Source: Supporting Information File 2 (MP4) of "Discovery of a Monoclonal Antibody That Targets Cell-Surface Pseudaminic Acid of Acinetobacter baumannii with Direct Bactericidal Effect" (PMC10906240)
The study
The authors raised mouse monoclonal antibodies against pseudaminic acid (Pse), a sugar in the capsule of some Acinetobacter baumannii strains, and test what these antibodies do to the bacteria in culture and in infected mice.

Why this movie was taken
It accompanies the microscopy of the Pse-producing A. baumannii strain Ab-00.191 treated with the antibody Pse-MAB1 (mouse IgG1, kappa). In the related still images, SYTO 9 and propidium iodide stain the bacteria, and the antibody is labelled with an Alexa Fluor 647 secondary; the two movie frames seen are greyscale, look like transmitted light, and show no fluorescence colour. It is a single panel without labels, clock or scale bar. Images were taken every 10 s for 10 min. The caption names neither strain nor treatment; these come from the text. The exact moment of antibody addition relative to the first frame is not stated.

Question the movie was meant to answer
How are the bacteria distributed, and does their position, movement or appearance change over 10 min with the antibody?

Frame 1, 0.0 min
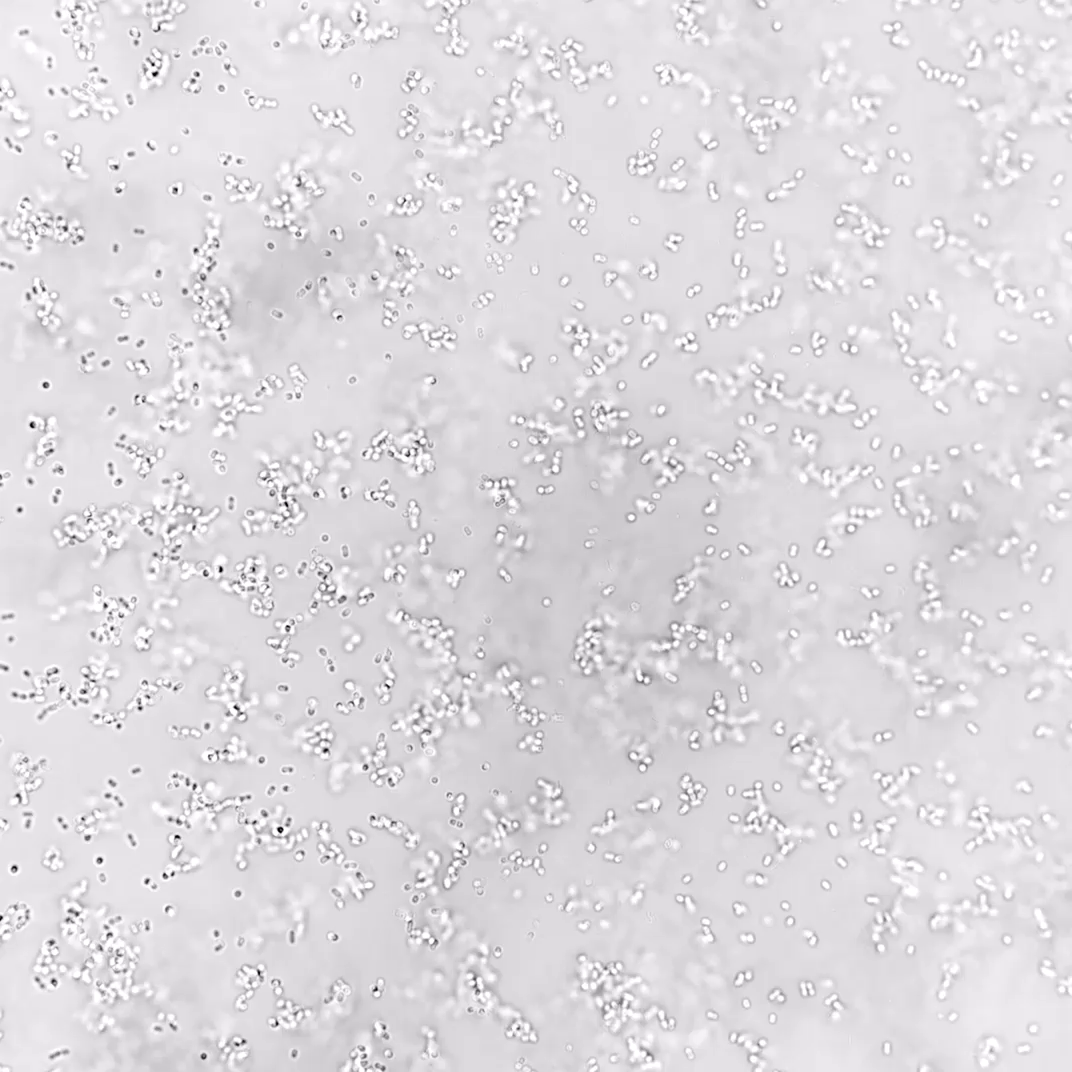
Acinetobacter baumannii is a Gram-negative coccobacillus that often stays paired after division. This strain surrounds its outer membrane with a capsule containing pseudaminic acid. Capsules of this kind generally shield the cell from complement and phagocytes, and their hydrated, often charged sugars help keep neighbours apart. Pse-MAB1 recognises that sugar. Because each IgG has two binding arms and a capsule repeats its sugar many times, one antibody could bridge two cells and agglutinate them. The species has no flagella, so free cells in liquid should move mainly by Brownian motion, and tethering should damp that jiggling. The movie can test whether cells collide and stick, settle, stay fixed or lyse.

The population is already partly aggregated: single cells and pairs lie among short chains and irregular, branched clusters, many of which extend out of focus and so have depth. Such open branching fits cells sticking where they first touch, probably through antibody bridges, but antibody timing is unknown and without an untreated field, natural clumping or incomplete separation could also explain it. Most cells keep compact, refractile outlines, with no widespread lysis, though this does not prove viability. The darker cells toward one side probably reflect focal height rather than death.

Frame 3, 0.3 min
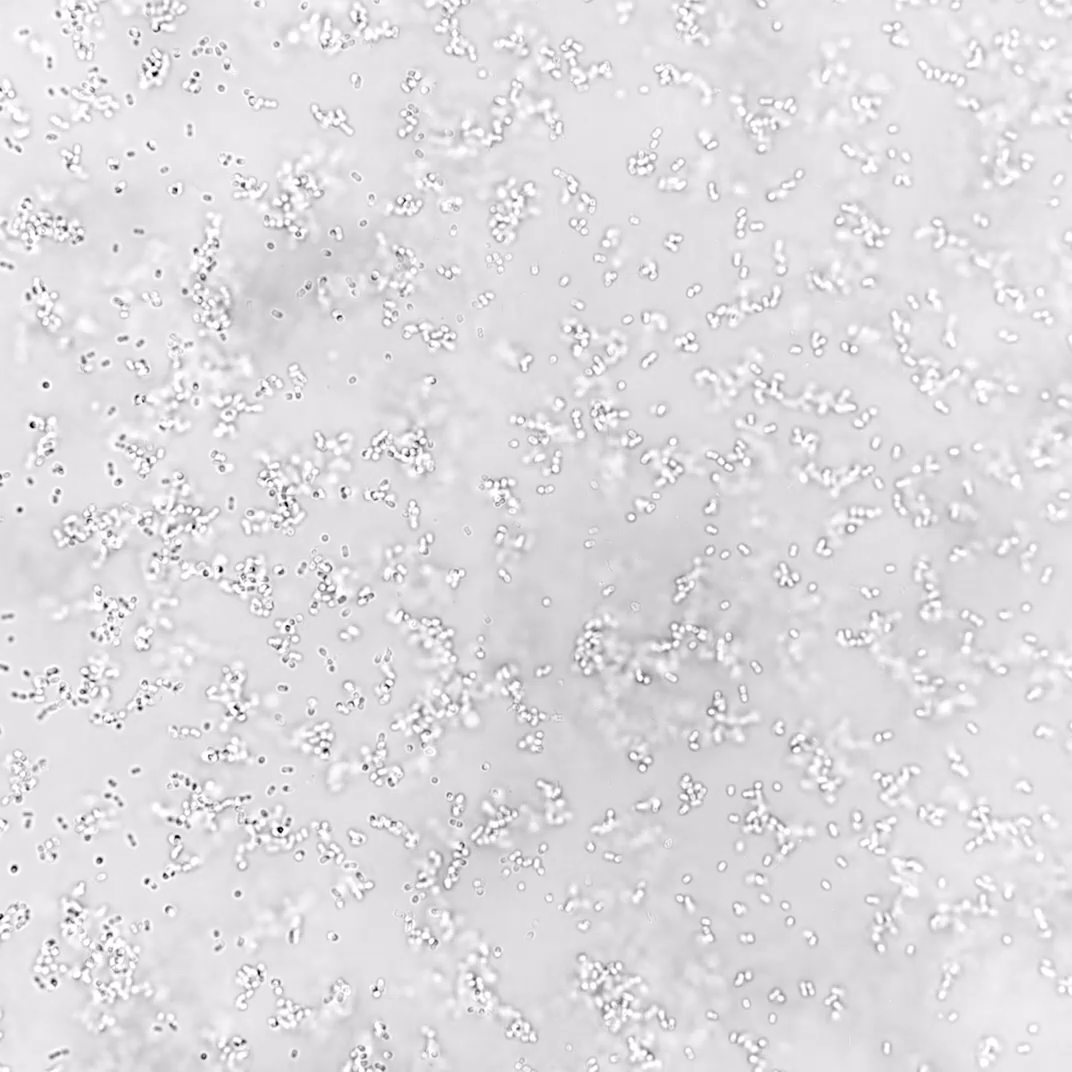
Most of the bacteria in focus are already immobilised, while material still suspended above them drifts and settles. Isolated singles and pairs hold position as firmly as cells in clusters. A free cell about 1 µm across should diffuse several micrometres in 20 s, so these loners are probably stuck to the glass. That qualifies my earlier point about damped jiggling: stillness alone cannot reveal antibody bridging, because surface adhesion arrests cells too.

The informative movement is in the suspended aggregates. A large diffuse shadow lies over the middle of the field at 0.0 min; it shrinks and shifts right and down within 20 s, so a loose mass well out of focus is probably being carried over the layer. Below the central branched clusters, a blurred clump sharpens into resolvable cells without visibly breaking apart, so it has probably sunk toward the surface layer. A new pair also appears in the gap between the two large central clusters. Clumps that arrive preassembled suggest that much of the sticking happened in suspension, but antibody bridging remains an inference. Established clusters keep their architecture, with no evident lysis.

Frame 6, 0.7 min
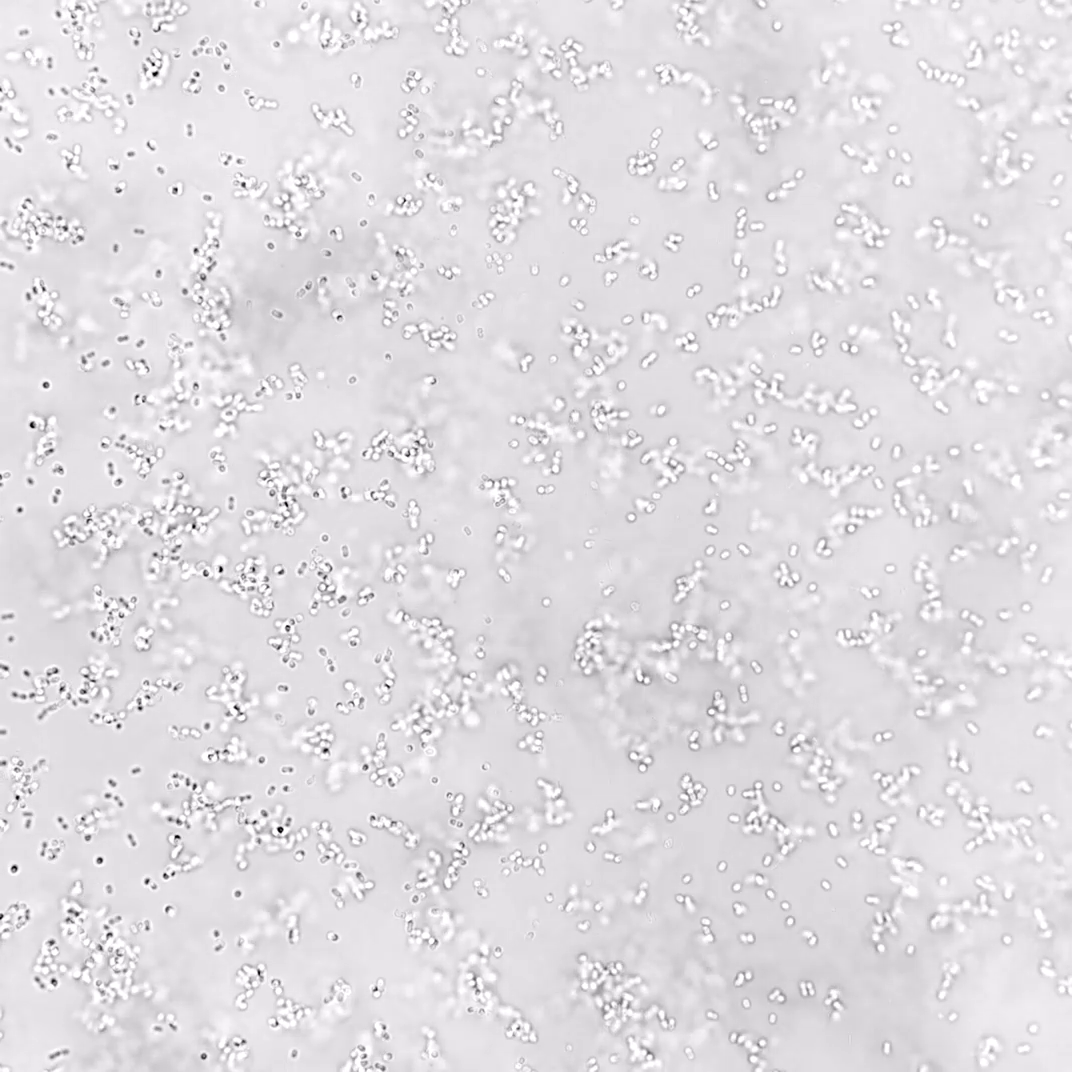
The attached bacteria stay locked in place, so the aggregates are neither breaking up nor visibly drawing together. Branches, gaps and even the single cells between clusters keep their arrangement, which argues against active crawling or rapid growth of aggregates by exchange of cells.

The clearest exception is a small group in the upper middle. Its members were partly blurred and loosely stacked, and they now form a sharper, more sideways-lying row beside a neighbouring cluster. The group probably pivoted or sank onto the surface while its cells stayed linked. Flexible capsule contacts or antibody bridges could allow that swing, but passive settling explains it equally well. The diffuse shadows also shift, consistent with bacteria still suspended outside the focal plane.

Most cells remain refractile, with no clear lysis. An antibody alone would not usually lyse a Gram-negative cell, whose killing generally needs complement or phagocytes, so intact outlines do not argue against binding.

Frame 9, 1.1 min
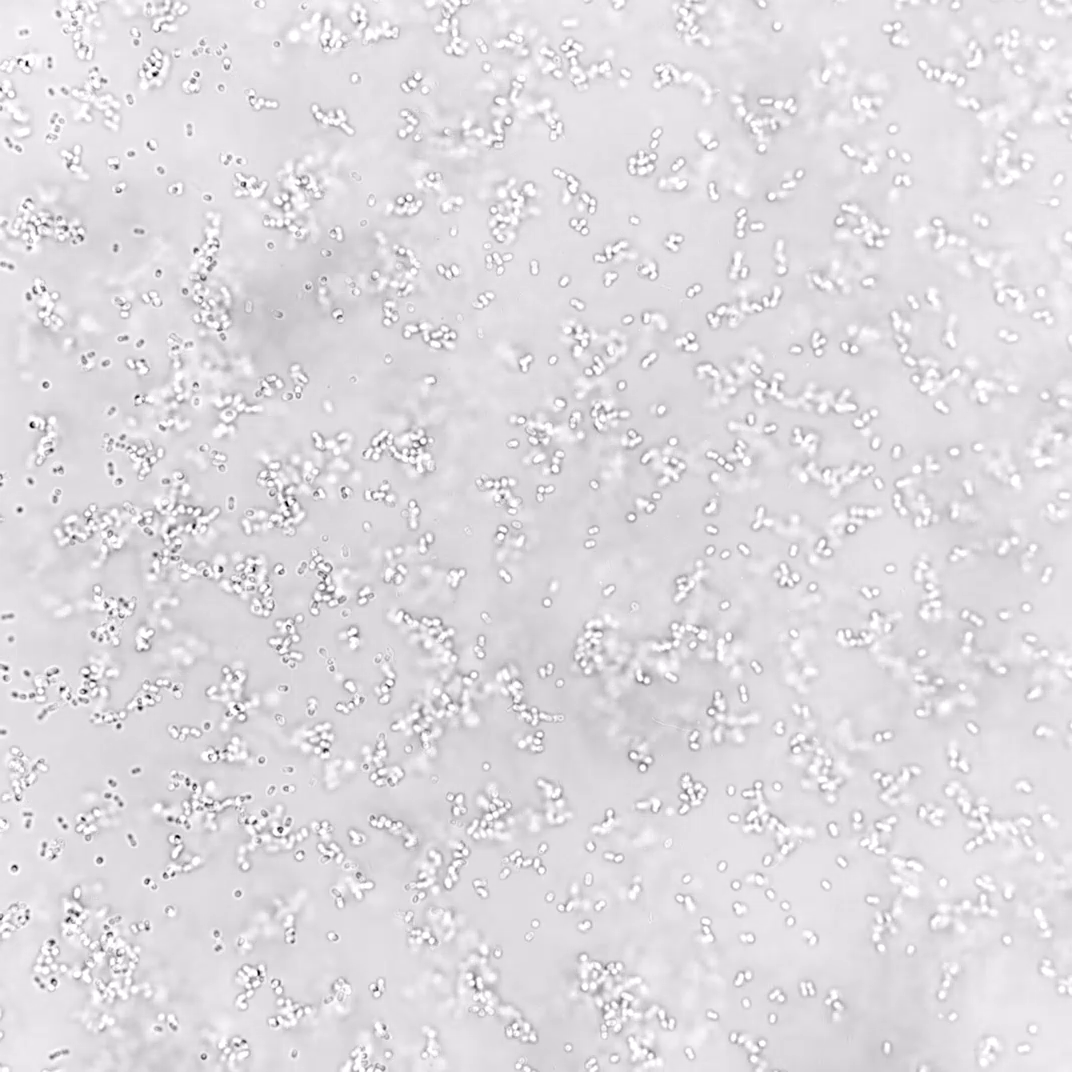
The attached population stays put while a few bacteria still visit it, so the aggregates are nearly static but the liquid above them is not empty. A blurred cell above the central branched cluster wanders down toward an attached single and ends close beside it, which fits Brownian motion and settling better than directed movement. Below those clusters, a free cell circles the edge of a small cluster, comes closest at about 1.0 min and has blurred away from focus by 1.1 min without joining. Close approach therefore does not guarantee a lasting bond, assuming the cells touched at all.

Between 1.0 and 1.1 min, many cells across a band left of centre change together from faint outlines to bright, refractile bodies without moving sideways. That points to one small focus step, not simultaneous changes in cell state, and it supports my focal-height explanation for the darker cells. A pair that seems to appear between the left and central clusters is part of the same step, because its faint outline was already there. The step came after the earlier sharpening I credited to settling, so it does not explain that away. Antibody bridging remains plausible, untested here; no clear lysis is visible.

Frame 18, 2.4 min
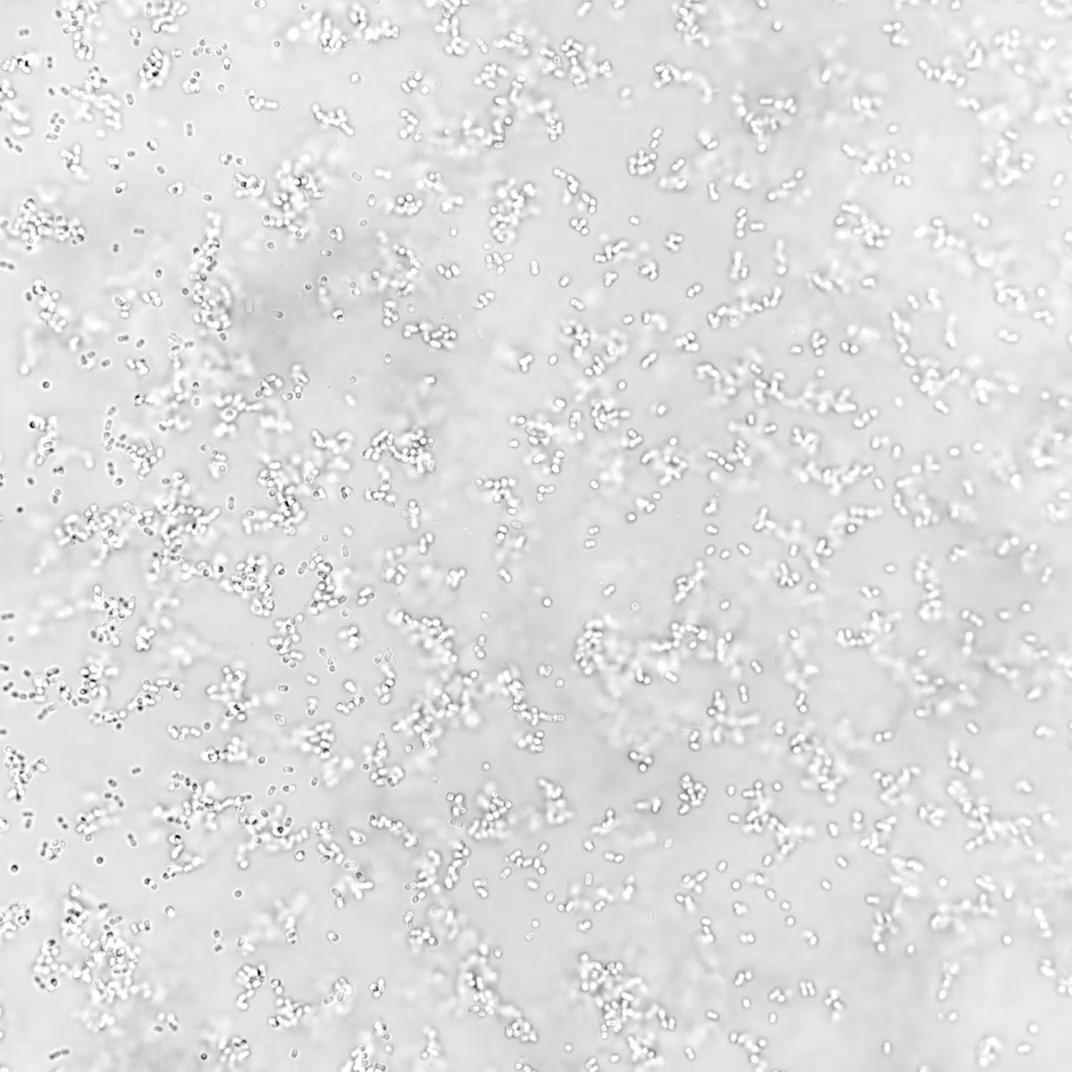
The surface layer is still gaining preformed groups from the liquid, while most bacteria already attached barely move. To the right of the large central cluster, the lower end of a blurred clump drops into focus as a pair by about 1.5 min and then stays put. A small group lands against one of the scattered singles farther below: it is blurred and swinging at 1.7 to 1.9 min and sharp by 2.1 min. Neighbouring cells keep their focus, so settling explains these arrivals better than the earlier focus step. At the left edge, a clump that had been turning since the start stops by 1.7 min, so a clump can stay loosely tethered for a minute or more before it locks.

Growth by landing clumps means cell-to-cell contacts survive both suspension and deposition. Antibody bridges across the capsule could supply that cohesion, but natural clumping could too. Capture is not universal: near the middle of the field, the wandering cell comes into focus against the attached single at 1.8 to 2.1 min, then drifts off again by 2.4 min. If they truly touched, one contact lasting some 20 s was not enough to bind them. No clear lysis is visible.

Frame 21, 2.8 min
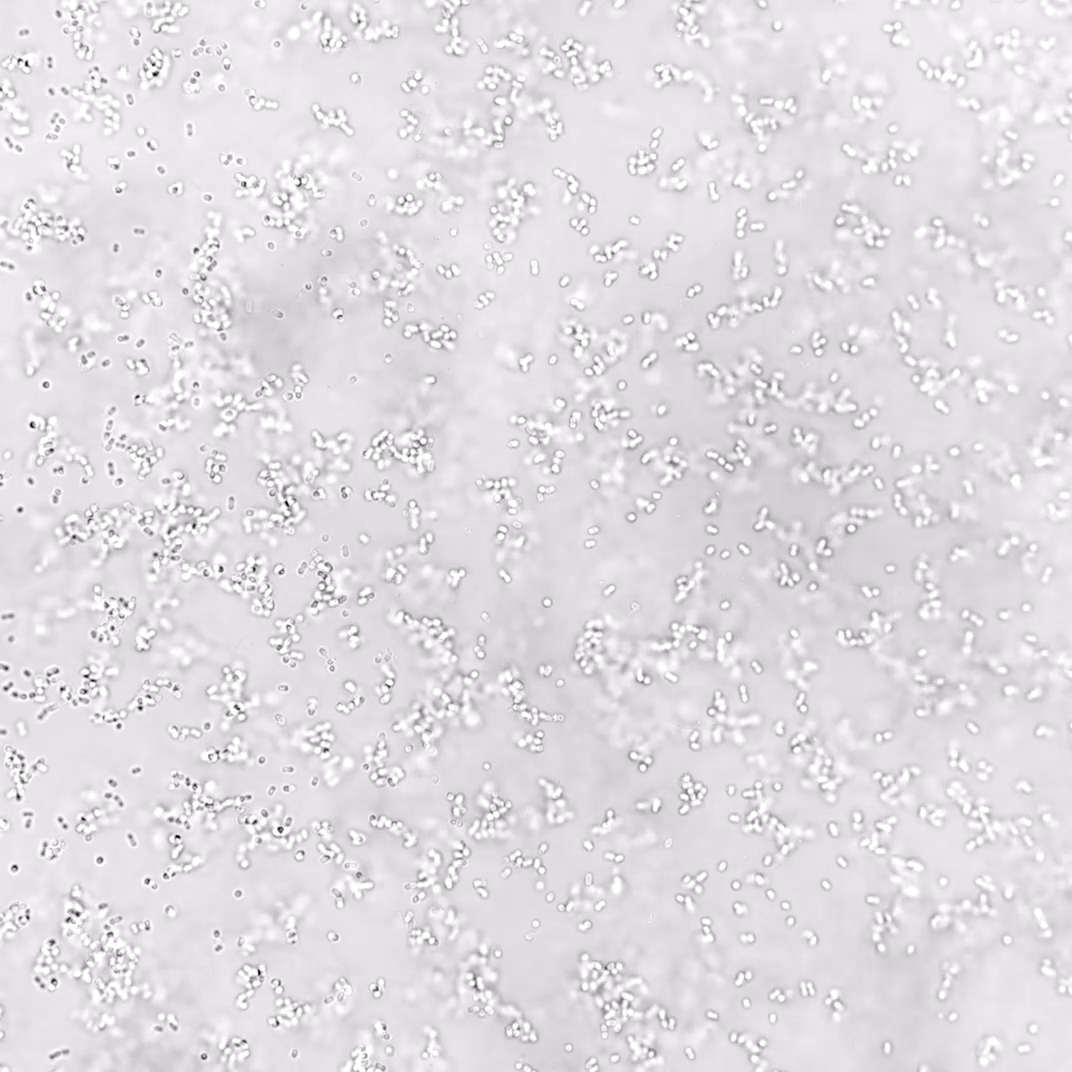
The attached bacteria remain essentially locked in place, while loosely organised material continues to move through the liquid above them. A broad, diffuse shadow reaches the right-central clusters and deepens over about 20 s, but the chains, pairs and lone cells beneath keep their positions and outlines. It is probably a suspended aggregate, or several, well outside the focal plane. So large a mass would diffuse slowly, so gentle flow or convection probably carries it if this is one moving body. The shadow therefore shows transport overhead, not a change in the attached cells.

Small clumps keep landing on the left side. One drops onto a small attached group at about 2.5 min and enlarges it, and near the left edge a blurred, curved chain sinks until its cells begin to resolve at 2.8 min. Docking onto cells already in place is how a surface cluster would grow through capsule contacts, whether antibody or natural stickiness holds them. The wandering cell above the central cluster, by contrast, has moved away from the attached single. That the clusters do not shift as material passes shows firm anchorage, but cannot separate antibody bridging from natural clumping or adhesion to glass. No lysis or clump break-up is evident.

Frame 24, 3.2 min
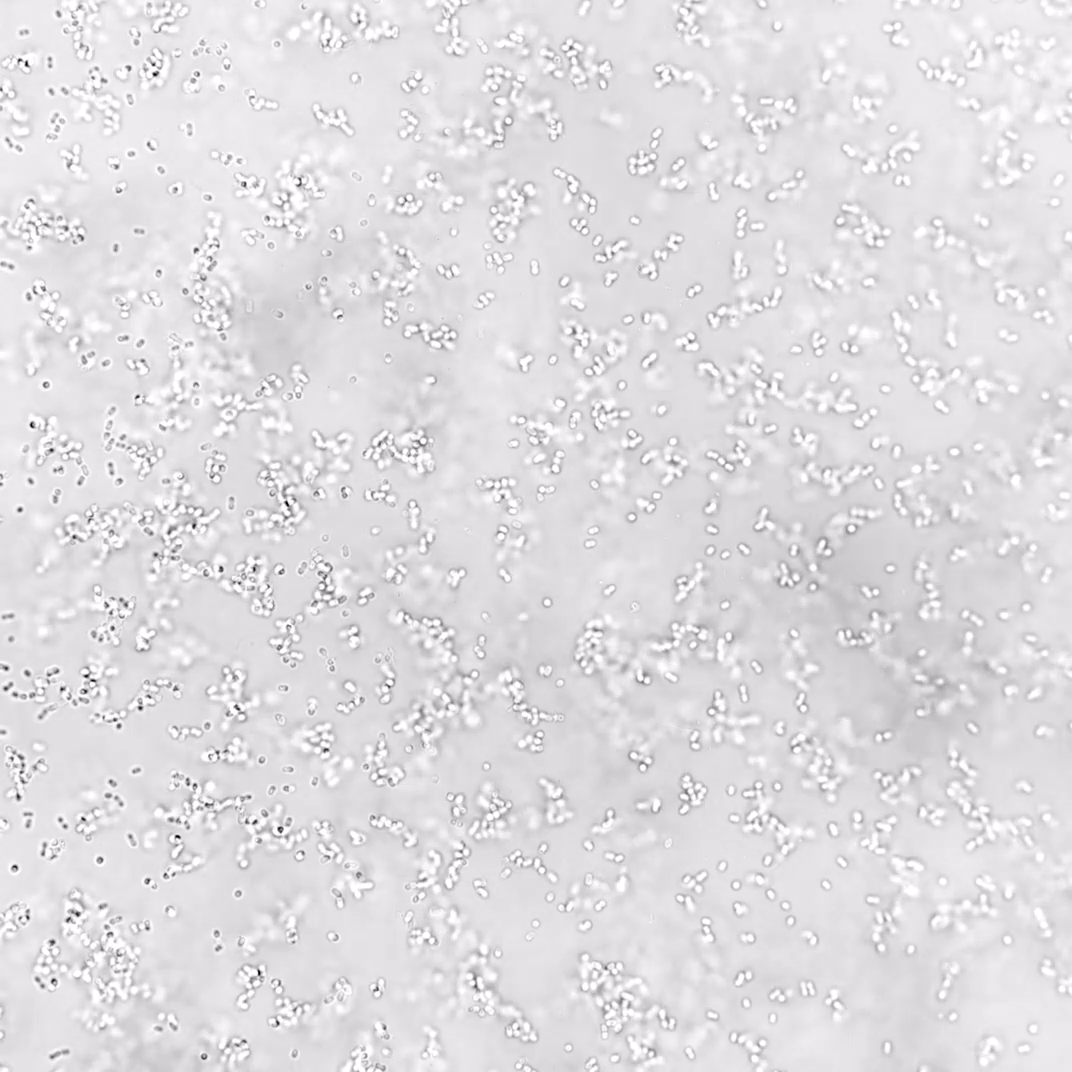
The attached layer stays locked in place while a large suspended mass keeps travelling over it. The broad shadow that had deepened over the right-central clusters moves off them at 2.9 min and by 3.2 min lies over the clusters farther down and to the right, leaving the chains, pairs and lone cells it passed in the same arrangement. That steady, one-way shift strengthens the single-body reading: a loose aggregate well out of focus, probably carried by slow flow at roughly 1 µm/s, judging by cell size. Random diffusion would move so large a mass much less.

The shadow beside the left clusters barely moves over the same interval, so the liquid is not carrying everything equally. That mass may sit in slower fluid or be held to a surface or a taller cluster; focus cannot decide which.

Near the left edge, the curved chain that was sinking at 2.8 min finishes its landing: by 2.9 min its cells are sharp beside an attached cluster, and they stay there. It came down as a joined group, which shows cohesion but not its cause. No clear detachment or lysis is visible.

